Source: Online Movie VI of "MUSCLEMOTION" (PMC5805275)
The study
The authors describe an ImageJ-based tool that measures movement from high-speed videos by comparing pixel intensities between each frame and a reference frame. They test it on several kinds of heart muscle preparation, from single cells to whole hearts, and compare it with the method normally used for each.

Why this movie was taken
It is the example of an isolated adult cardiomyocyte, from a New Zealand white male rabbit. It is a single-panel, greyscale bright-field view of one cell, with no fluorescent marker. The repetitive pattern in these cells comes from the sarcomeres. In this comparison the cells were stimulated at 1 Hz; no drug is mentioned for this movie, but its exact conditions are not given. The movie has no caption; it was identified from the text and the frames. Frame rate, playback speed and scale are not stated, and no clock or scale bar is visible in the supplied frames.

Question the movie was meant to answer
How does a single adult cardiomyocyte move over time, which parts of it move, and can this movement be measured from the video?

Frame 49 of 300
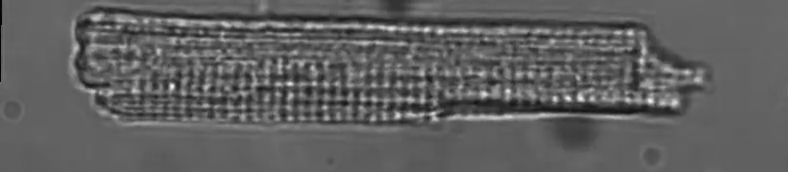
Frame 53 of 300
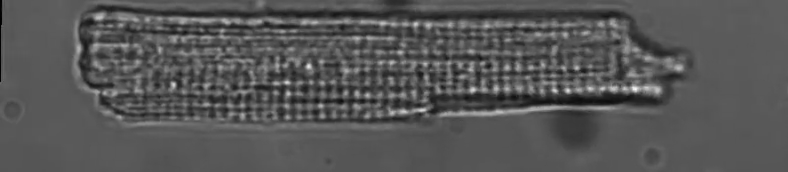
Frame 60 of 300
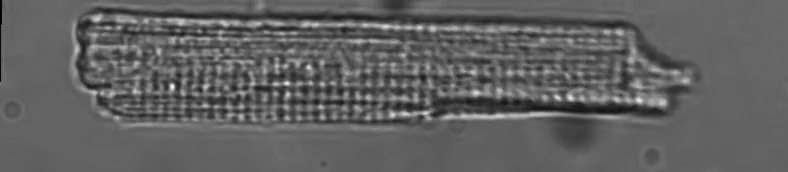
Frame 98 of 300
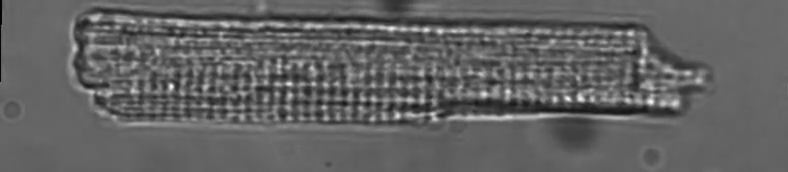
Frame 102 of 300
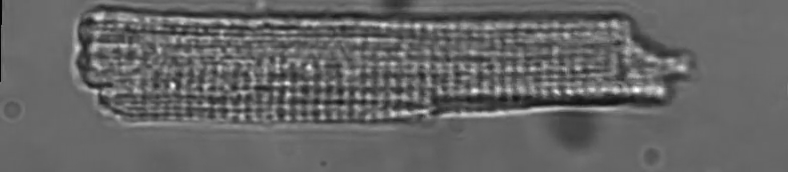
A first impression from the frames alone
The bend reverses before the length does, so the free end traces a loop each beat. Seen: the sideways swing starts back at or before peak shortening (about frames 56, 155 and 205). By frame 260 it is nearly gone while about half the shortening remains. Established: viscous drag cannot reverse a motion by itself. Inference: one side of the cell may lose force earlier, meaning transverse dyssynchrony within one cell, or an elastic attachment or bent body may recoil. The background does not mention this.

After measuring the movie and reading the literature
Heart cell's bend relaxes before its length
In one beating rabbit heart cell the free end swings sideways as the cell shortens and swings back before the cell has re-lengthened, so the tip traced the same kind of loop in 5 of 5 complete beats; the cause could not be tested.

The cause of this motion is not settled: no calcium signal, force or view of the attachment exists, and the passive models I could test failed the harder of two tests. The motion itself is clear.

As this rabbit myocyte shortens, its right half bends upward, and the bend goes away before the shortening does. In 5 of 5 complete beats of the one cell, the swing starts with the shortening but peaks 0.7-2.5 frames earlier, and at half-recovery leads by 1.5-2.2 frames, about 30-45 ms if the ~50-frame period is the paper's 1 Hz pacing. With a tenth of the swing left, 45-67% of the shortening remains. The loop always runs the same way and fills 32-48% of its box; a template from the contracted tip gives the same result. Debris stays still. The first reader's observation is right.

The bend belongs mainly to the distal half. Tilt there peaks at 43-61 mrad and reverses sign during relengthening; near the left end it is about 10-15 mrad.

Is one flank early? In the distal half the lower flank lags by 2-10 ms across two methods, but this is below one frame and in one method clears zero in only 3 of 5 beats; the other two still loop. A bent rod has one side shorter whatever bends it, so this cannot tell force from recoil.

Passive models describe whole beats well: R2 0.92-0.97 for length plus speed, 0.96-0.99 for a short memory of length, the latter transferring between beats at 0.92-0.98. Yet fitted on shortening alone, both predict relengthening poorly (-0.11 to 0.61, and -7.75 to 0.60). Relaxation therefore follows a different rule from contraction. That could be changing stiffness or grip, or an active difference in force decay. I put unequal adhesion with recoil at about 45%, active dyssynchrony 30%, out-of-plane motion 15%.

A gel-attached cell in movie VII retraces a line; one stem-cell-derived cell in movie II shows small loops at some points. Neither is a matched control.

The paper mentions transverse movement as an unwanted effect and plots scalar traces. The nearest opened work, PMC2829623, describes adhesion-dependent rotation. What remains new is the order of events in one cell. Eight searches of open-access titles and abstracts found no report of it, which is weak evidence of absence.

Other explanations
1. Active transverse dyssynchrony, about 30%. For: relaxation behaves differently from contraction (above), as an active difference in force decay could; distal lower flank lags upper by 4-10 ms in 5 of 5 beats in the polynomial fit, and by 9, 2, 8, 2, 5 ms in the thin-band fit, with bootstrap interval above zero in 3 of 5 beats; proximal half shows -3 to -6 ms. Against: all lags are under one frame; in 2 of 5 beats (94, 193) the interval includes zero yet loops are 32% and 42% of the box; in the beat at 94 the upper flank stays shorter through most of relengthening in both fits; the two methods disagree on which flank shortens more in 2 of 5 beats (143, 243). Any bend makes one flank shorter, so flank length cannot separate force from recoil.
2. Out-of-plane lift or roll of the free end as main cause, about 15%. For: image correlation falls to about 0.7-0.8 in the distal half. Against: tip, corner and lower tip share the path and both distal edges move up together. Not excluded: single focal plane.
3. Longitudinal spread of contraction, under 5%: distal minus proximal delay is -7 to +4 ms with no fixed sign.
4. Tracking, compression, drift or stage artefact, under 2%: debris still, two opposite templates agree, five repeats.
Remainder: a mixture.

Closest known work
Nearest: PMC2829623 (opened, passages read). Says adult myocytes rotate or move perpendicular to the raster line depending on adhesion points, treated as a source of error. Same: sideways movement of an isolated myocyte. Left as new: the order of events, i.e. bend returning before length, measured in one cell.
PMC3136939 (opened, passages): 1 Hz-paced myocytes deform anisotropically in width and depth 'without hysteresis'. Differs: local strain, not bending of the axis.
PMC9971815 (opened, passages): patchy calcium rise times in healthy ventricular cells, earlier at some ends. Makes dyssynchrony plausible; no bending.
PMC9013801 (opened, passages): sarcomere length variability within cells; no flank timing in the passages.
PMC7511828 (opened, one passage): motion directions in hiPSC-CM sheets depend on pacing site; multicellular.

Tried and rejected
Dense TV-L1 flow drifted by tens of pixels on the periodic striations and was discarded. FFT sarcomere period by band was too coarse for flank timing. Static dependence of swing on length fits worse. Symmetric drag and linear memory both fail to predict relengthening from shortening. A first parallel flow attempt returned nothing. My first submission favoured passive recoil at 60%; lowered after a check.

